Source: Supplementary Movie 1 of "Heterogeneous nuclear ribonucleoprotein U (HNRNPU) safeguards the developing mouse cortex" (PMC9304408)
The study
The authors remove the function of HNRNPU, a nuclear protein that binds RNA and DNA and takes part in RNA splicing, in the developing mouse cortex and in cultured cortical cells, and examine what this does to neural progenitors and neurons.

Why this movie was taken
It is the no-Cre control in a set of four; the other three add Cre under different promoters (CAG, Tbr2 or Ta1). Cortices of E13 mouse embryos carrying two floxed Hnrnpu alleles were electroporated with a dual-colour Cre reporter, dissociated and plated on coated glass. The reporter gives green fluorescence (ZsGreen) in transfected cells; if Cre cuts it, green is removed and red (mCherry) can be made. No Cre plasmid was added here. Spinning disk confocal, single panel, starting 24 h after plating, one image every 5 min for about 5 h (printed clock 0:00 to 4:55 h). Scale bar 30 µm.

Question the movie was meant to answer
How do individual transfected cells without added Cre look and behave over about 5 h, and does their colour or survival change?

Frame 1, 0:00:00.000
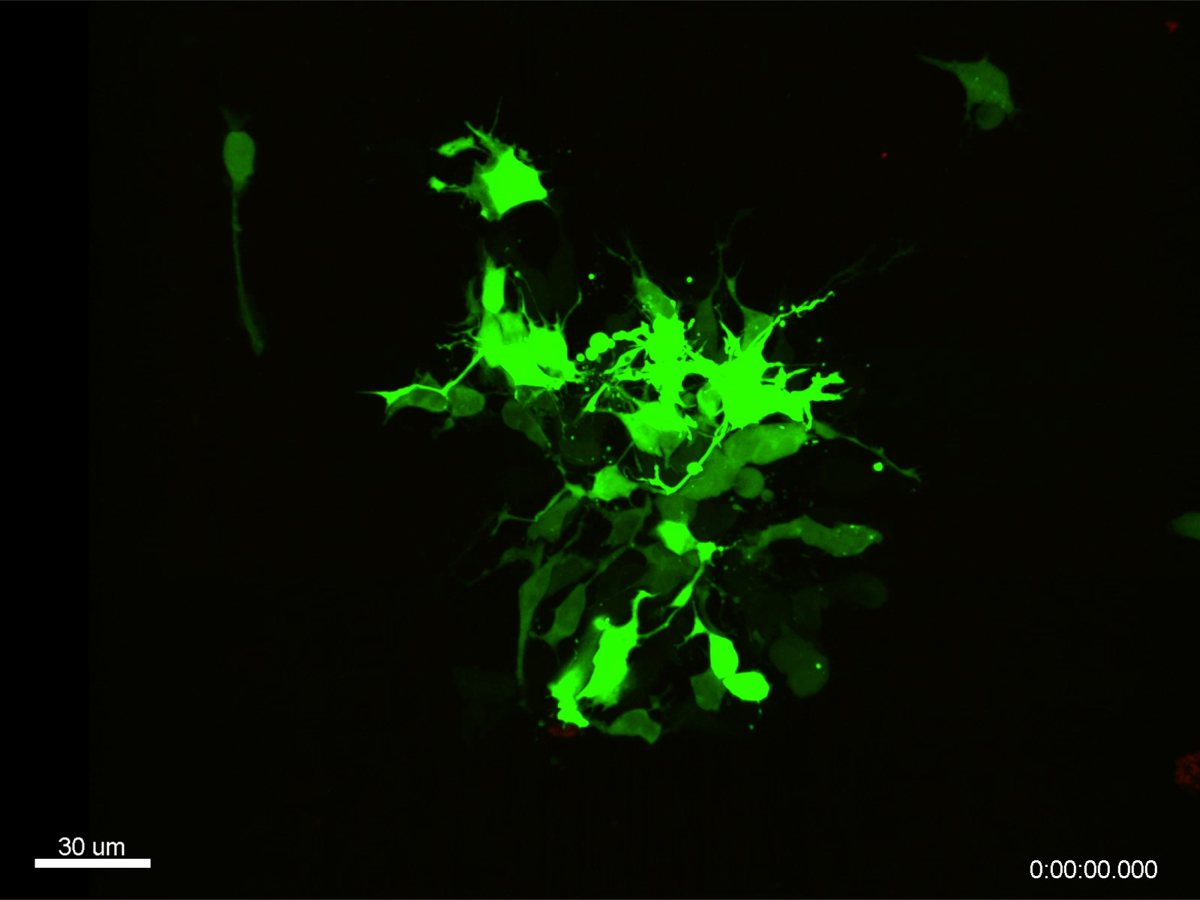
These are cells from the E13 mouse cortex, a mix of dividing progenitors (radial glia and intermediate progenitors) and newborn neurons, about a day after plating. In the intact cortex, radial glia span the wall and their daughters migrate outward along them; dissociation removes that scaffold, so the cells must attach to the coated glass and to each other. Both Hnrnpu alleles are floxed but no Cre was supplied, so the gene should remain intact and HNRNPU should keep supporting RNA splicing. The reporter should likewise stay uncut, with ZsGreen kept and mCherry silent. The movie thus tests the baseline: whether transfection, culture and imaging alone alter colour or survival.

At the start, ZsGreen fills dozens of cells, most gathered in one cluster with processes reaching out from its edges. Their brightness varies widely, probably because they took up different plasmid doses; the brightest are saturated, hiding their internal structure. A solitary cell has an oval soma, a long process and a short opposite tuft, a bipolar form that fits a migrating neuron or a progenitor, while a brighter neighbour of the cluster bears many short protrusions. Round ZsGreen beads within the cluster suggest that some cells or processes have already blebbed or fragmented. The few mCherry-channel specks lie away from ZsGreen cells, except for a small crescent against the cluster's lower edge; none fills a cell, so they are probably autofluorescent debris rather than recombined cells.

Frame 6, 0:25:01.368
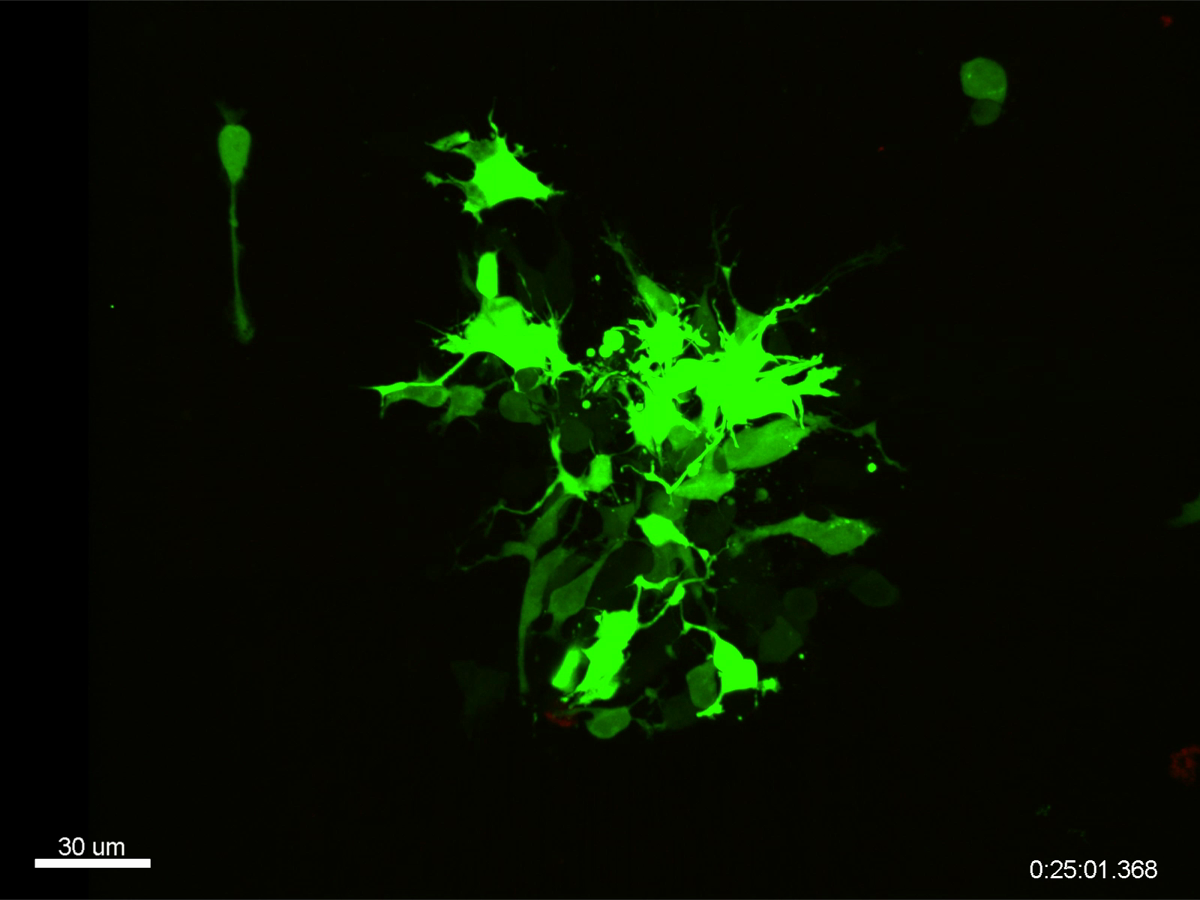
Cells are already being lost without Cre, while others remodel their adhesions within minutes. A dim, smooth, round cell beside the brightest mass is present at 0:10 and gone at 0:15, leaving its small round neighbour. A dim cell at the cluster's lower right then disappears between 0:15 and 0:20, while the cell pressed against it stays. Membrane rupture or detachment would fit such sudden loss.

The isolated cell far from the cluster withdraws its pointed process by about 0:20 and is compact and still rounding at 0:25, with its small round companion attached. It keeps its ZsGreen, so its membrane is probably intact. Rounding for mitosis would fit a progenitor, but loss of adhesion or early death could look the same; a division or blebbing would decide.

The opposite happens at the cluster's lower edge, where a smooth, rounded bright pair becomes an angular mass with short new protrusions, probably through actin-driven spreading. They could be recent daughters re-attaching, but no division was seen. The bright many-armed cell above the cluster also extends a new pointed protrusion, while the solitary bipolar cell keeps its shape and hardly moves. No ZsGreen cell clearly gains mCherry, consistent with an uncut reporter.

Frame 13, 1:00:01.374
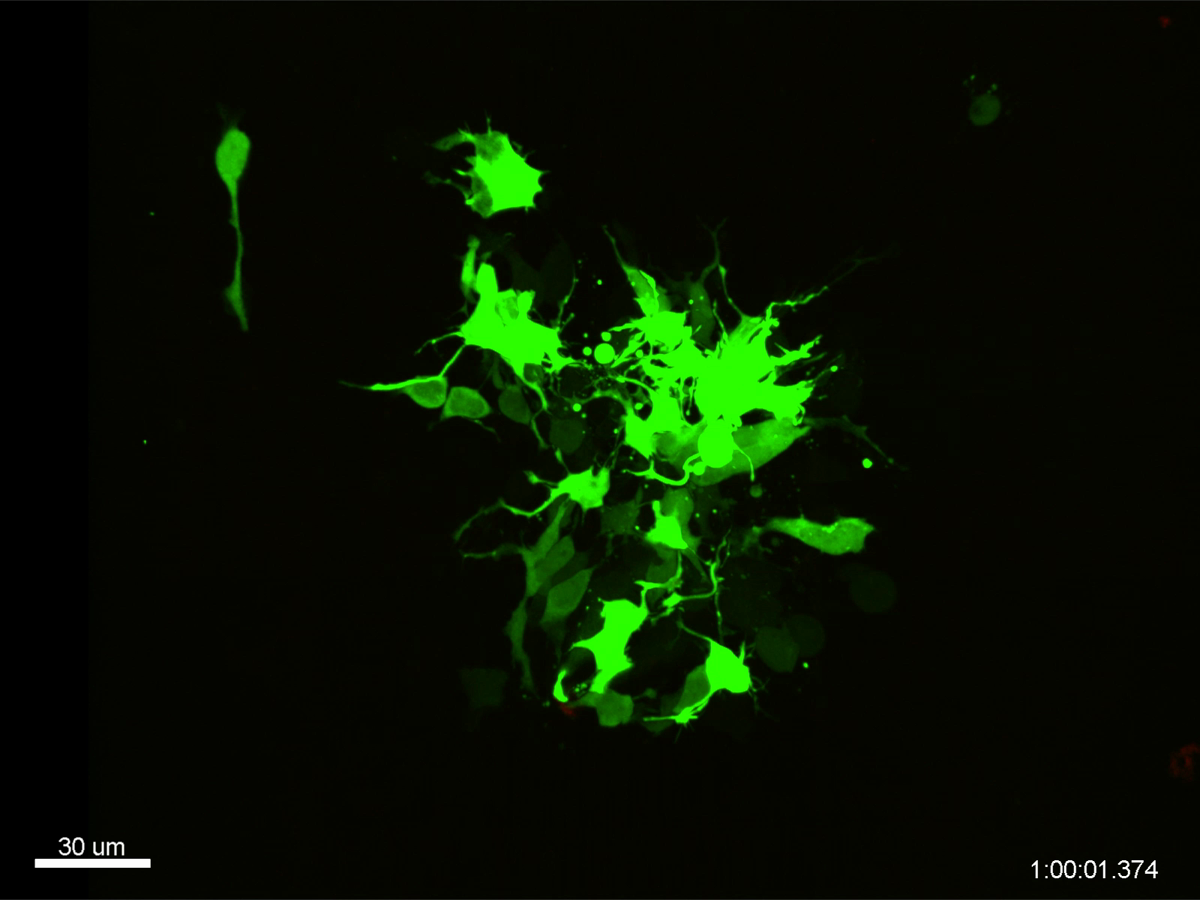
The isolated cell completes its rounding and is then lost abruptly, so division is now unlikely. It is a smooth sphere at 0:30, but by 0:35 its ZsGreen body is gone, leaving a few specks beside its dimmer companion, which remains. Membrane rupture would release soluble ZsGreen this fast; detachment into the medium could look the same. Either way, transfected cells keep disappearing here without added Cre, which sets a background rate for the Cre movies.

Other cells keep testing their surroundings. The many-armed cell sends a long, thin process toward the cluster around 0:30–0:35, then withdraws it and becomes more compact, as if the contact was not stabilised. At the cluster's left edge, the bright group lengthens a process that runs out past two dimmer cells. Below the brightest mass, an angular cell becomes round and brighter by 1:00, probably because it thickens as it contracts; mitotic rounding and early death are both possible. At the cluster's lower end, a plump bright cell shrinks to a thin, beaded crescent between 0:40 and 1:00; it may have retracted, merged into its neighbour's outline or begun to fragment.

The solitary and right-edge cells brighten steadily, probably as ZsGreen accumulates, whereas the dim companion does not. No ZsGreen cell visibly switches to mCherry.

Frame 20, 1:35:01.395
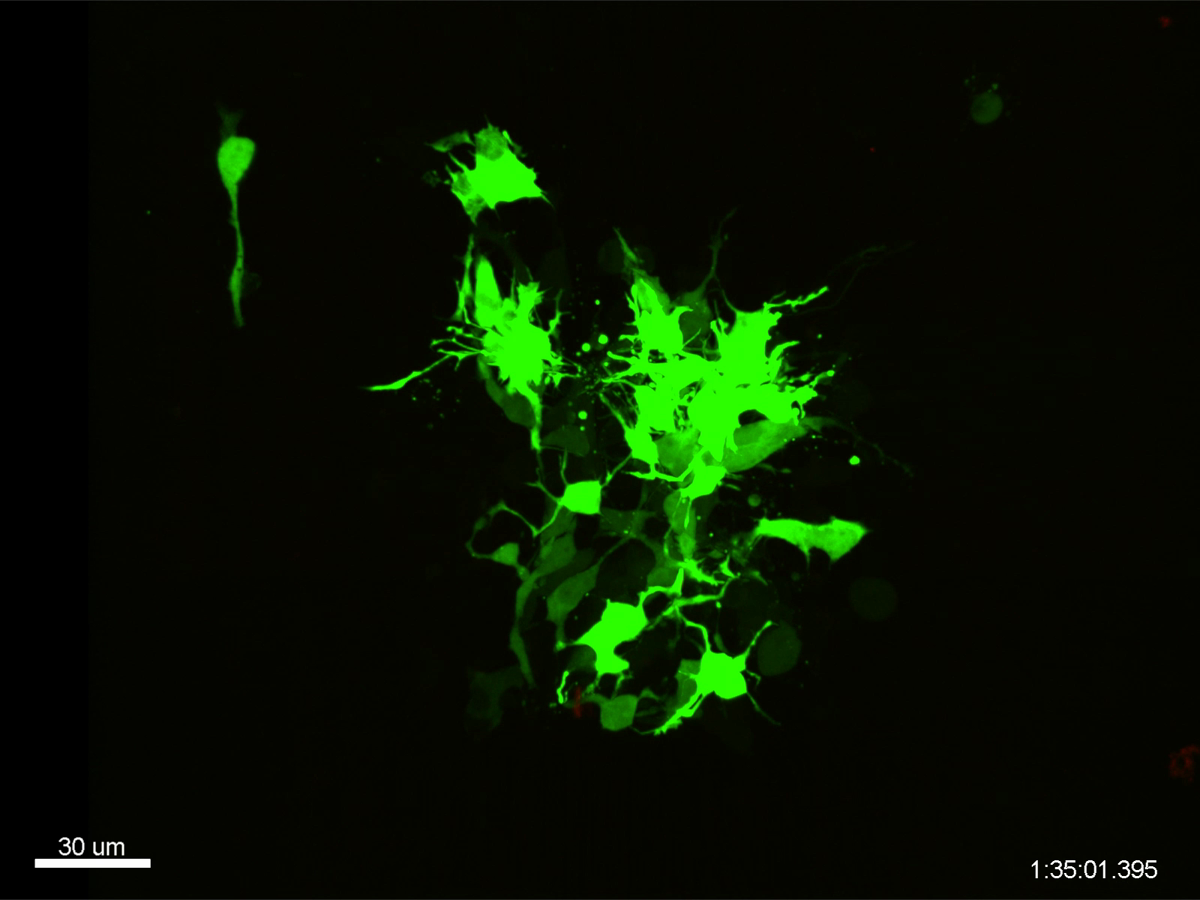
Loss of individual cells continues without added Cre, this time as a pair. Two neighbouring cells at the cluster's left edge become smooth and round by 1:20, with ZsGreen stronger at their rims than inside. Both are still present at 1:30 and gone by 1:35, leaving specks. As with the isolated cell, rapid loss after rounding fits membrane rupture or detachment. The pair's ZsGreen was rising until it vanished, so the reporter did not leak away slowly beforehand. Culture stress or reporter expression could contribute, but neither is tested here.

Rounding is not always terminal: the rounded cell below the brightest mass re-elongates from 1:05 and is angular by 1:20, with no division, so reversible contraction now fits best. At the cluster's lower end, a bright cell extends a new process by 1:20 and is clearly multipolar by 1:35, a form common in intermediate progenitors and young neurons. No ZsGreen cell visibly gains mCherry.

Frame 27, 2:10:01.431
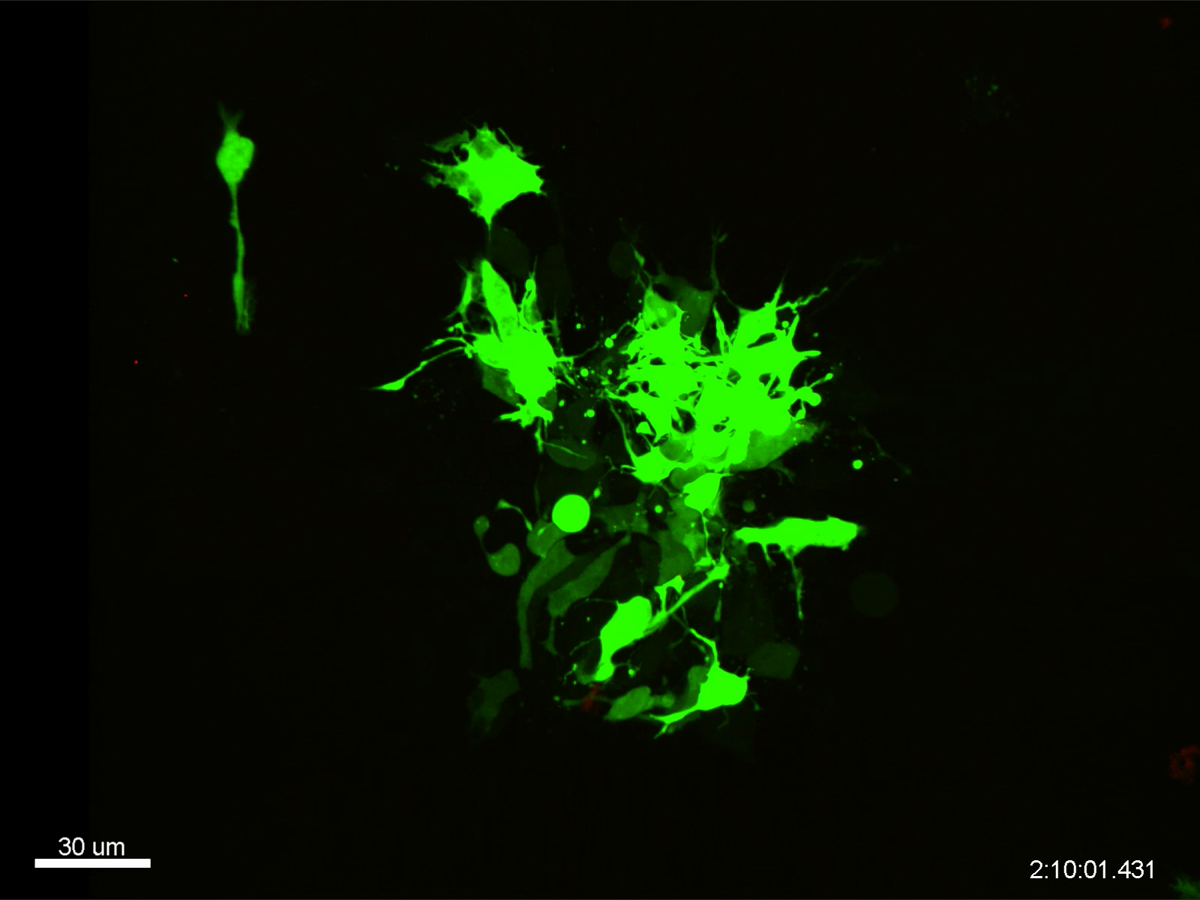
A bright cell in the middle of the cluster gives up its adhesions and rounds, a choice between mitosis and death that is still open. At 1:35 it is angular with several thin processes; these thin out and withdraw from about 1:45, and by 2:10 the soma is a smooth sphere. Progenitors round through cortical tension before dividing, but several cells lost earlier were also round first, and no division is visible yet. A dim neighbour loses its looping process and rounds by 2:00, then becomes irregular again. The dim companion of the lost isolated cell also disappears, between 1:50 and 1:55, leaving specks and adding to the no-Cre loss.

Surviving cells repolarise. The lower multipolar cell withdraws several arms, while its neighbour builds a long, straight process by 2:05, probably microtubule-supported. The cell at the cluster's right edge elongates and sends out a thin side branch. Multipolar shape is therefore transient here and a poor guide to identity. No ZsGreen cell visibly gains mCherry.

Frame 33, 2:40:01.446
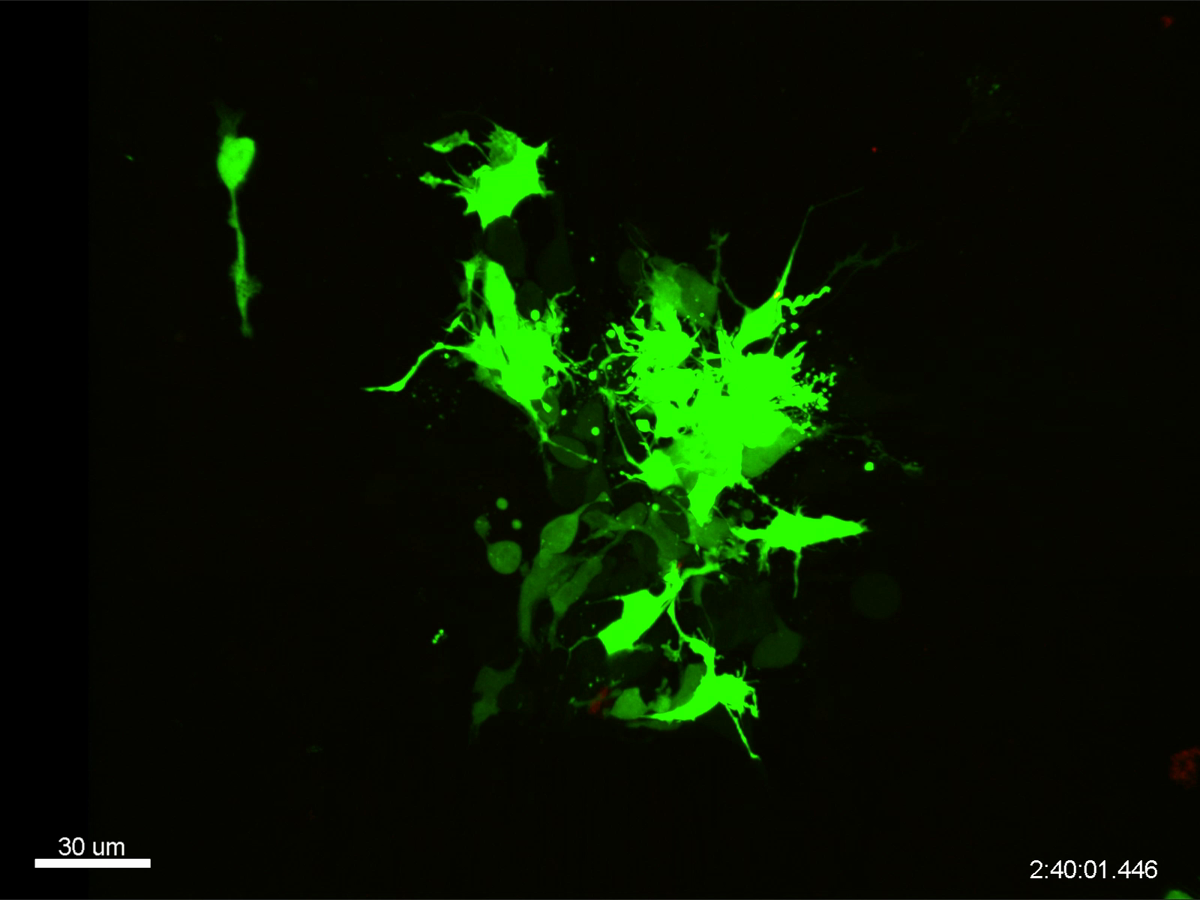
The rounded bright cell was heading for loss, not division: it stays a smooth sphere until 2:20 and is gone at 2:25, with no daughters in its place. As before, membrane rupture or detachment would explain the sudden ZsGreen loss. Its dim neighbour, which I called irregular again, instead resolves into a round body with separate beads, probably by apoptotic blebbing. Along the right side of the brightest mass, cell edges break into beads from about 2:30, which could be blebbing or process fragmentation.

Other cells remain able to grow. At the top of that mass, one cell's short spike lengthens progressively from about 2:25 into a thin process roughly 30 µm long, fast enough to suggest protrusive extension, though its identity as an axon is untested. The lower multipolar cell also sends out a new process by 2:35, whereas an upward process on the left group lengthens around 2:20 and retracts by 2:40.

A tiny mCherry-channel spot at the long process's base appears only at 2:40, so it is probably debris, not recombination.

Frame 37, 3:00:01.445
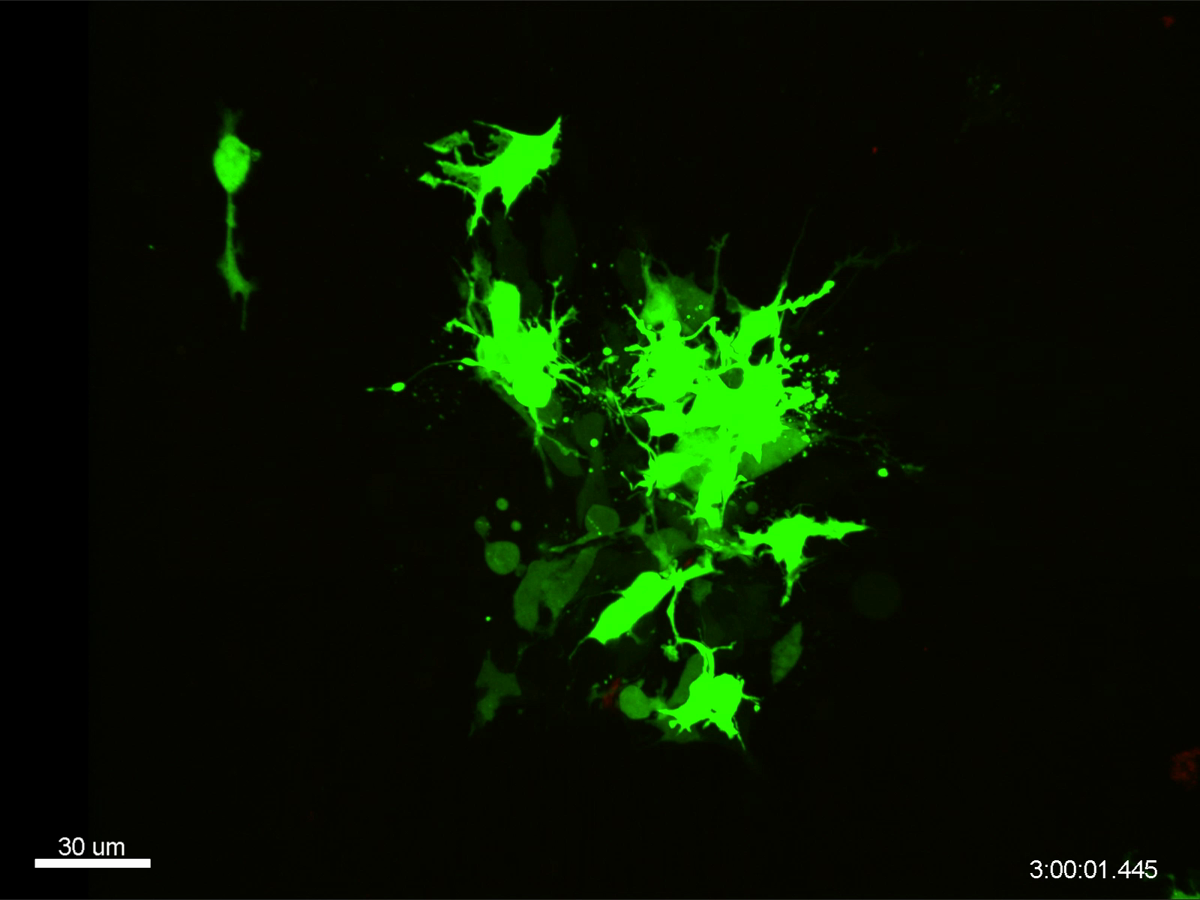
Growth and withdrawal are now nearly balanced, so these cells are remodelling rather than steadily elongating. The roughly 30 µm process atop the brightest mass thins and dims from 2:45 and is a faint thread by 3:00, so it was not stabilised and an axon now seems less likely. The left group's long process thins by 2:55, leaving a bright bead near its tip; retraction or early fragmentation could explain this. The lower multipolar cell pulls in its arms and becomes compact, while the many-armed cell above the cluster elongates and sends a new process toward the cluster by 3:00, probably through local actin protrusion. The right-edge cell thickens its side branch.

Loss also continues: a dim, spindle-shaped cell rounds by 2:50 and is gone at 3:00, again without visible daughters. A neighbour beside it remains and looks rounder.

The mCherry-channel spot is absent by 2:45, supporting debris, and no ZsGreen cell visibly gains mCherry.

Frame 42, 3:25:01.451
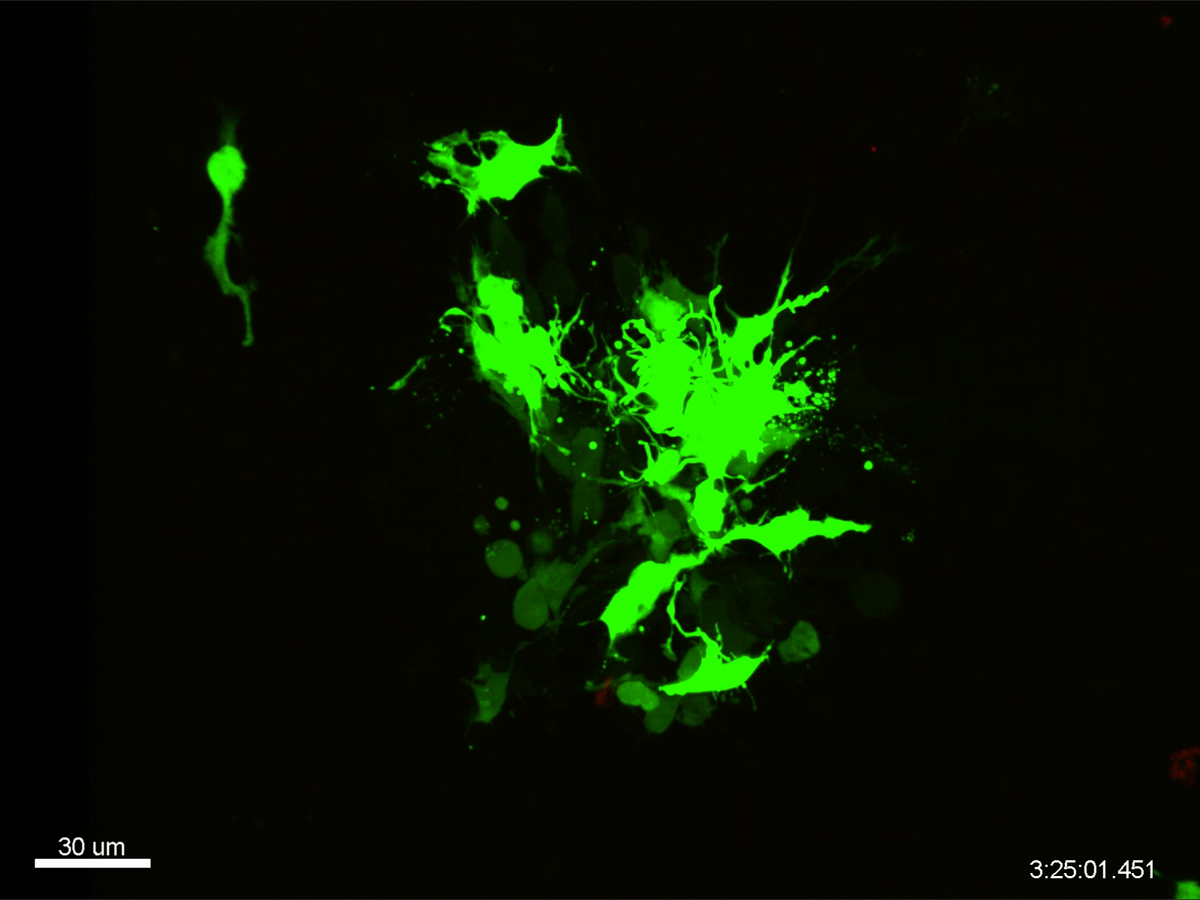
Surviving cells simplify from many-armed to more polarised shapes. The lower multipolar cell, compact at 3:00, flattens by 3:10 and is a two-pointed wedge by 3:25, while the right-edge cell withdraws the side branch it had thickened and straightens along one axis. The solitary bipolar cell extends its process tip several micrometres; a swelling along the process now sits nearer the soma, which hardly moves. Migrating neurons also form such swellings ahead of the nucleus (PMC5472699), but its contents are unmarked here and no migration follows. The thread on top of the brightest mass thickens again at its base by 3:25, so it had not been abandoned.

Under the brightest mass, cells pull apart between 3:05 and 3:10, probably by contractile withdrawal of weak contacts. Loss continues: the dim cell that had rounded up beside the one lost at 3:00 is a smooth sphere at 3:10 and gone at 3:15, without visible daughters. Two other dim cells round up but remain.

Beads multiply along the mass's right side, and the left group's process tip now looks cut off from its shaft, favouring fragmentation, although a very thin link could go undetected. No ZsGreen cell visibly gains mCherry.

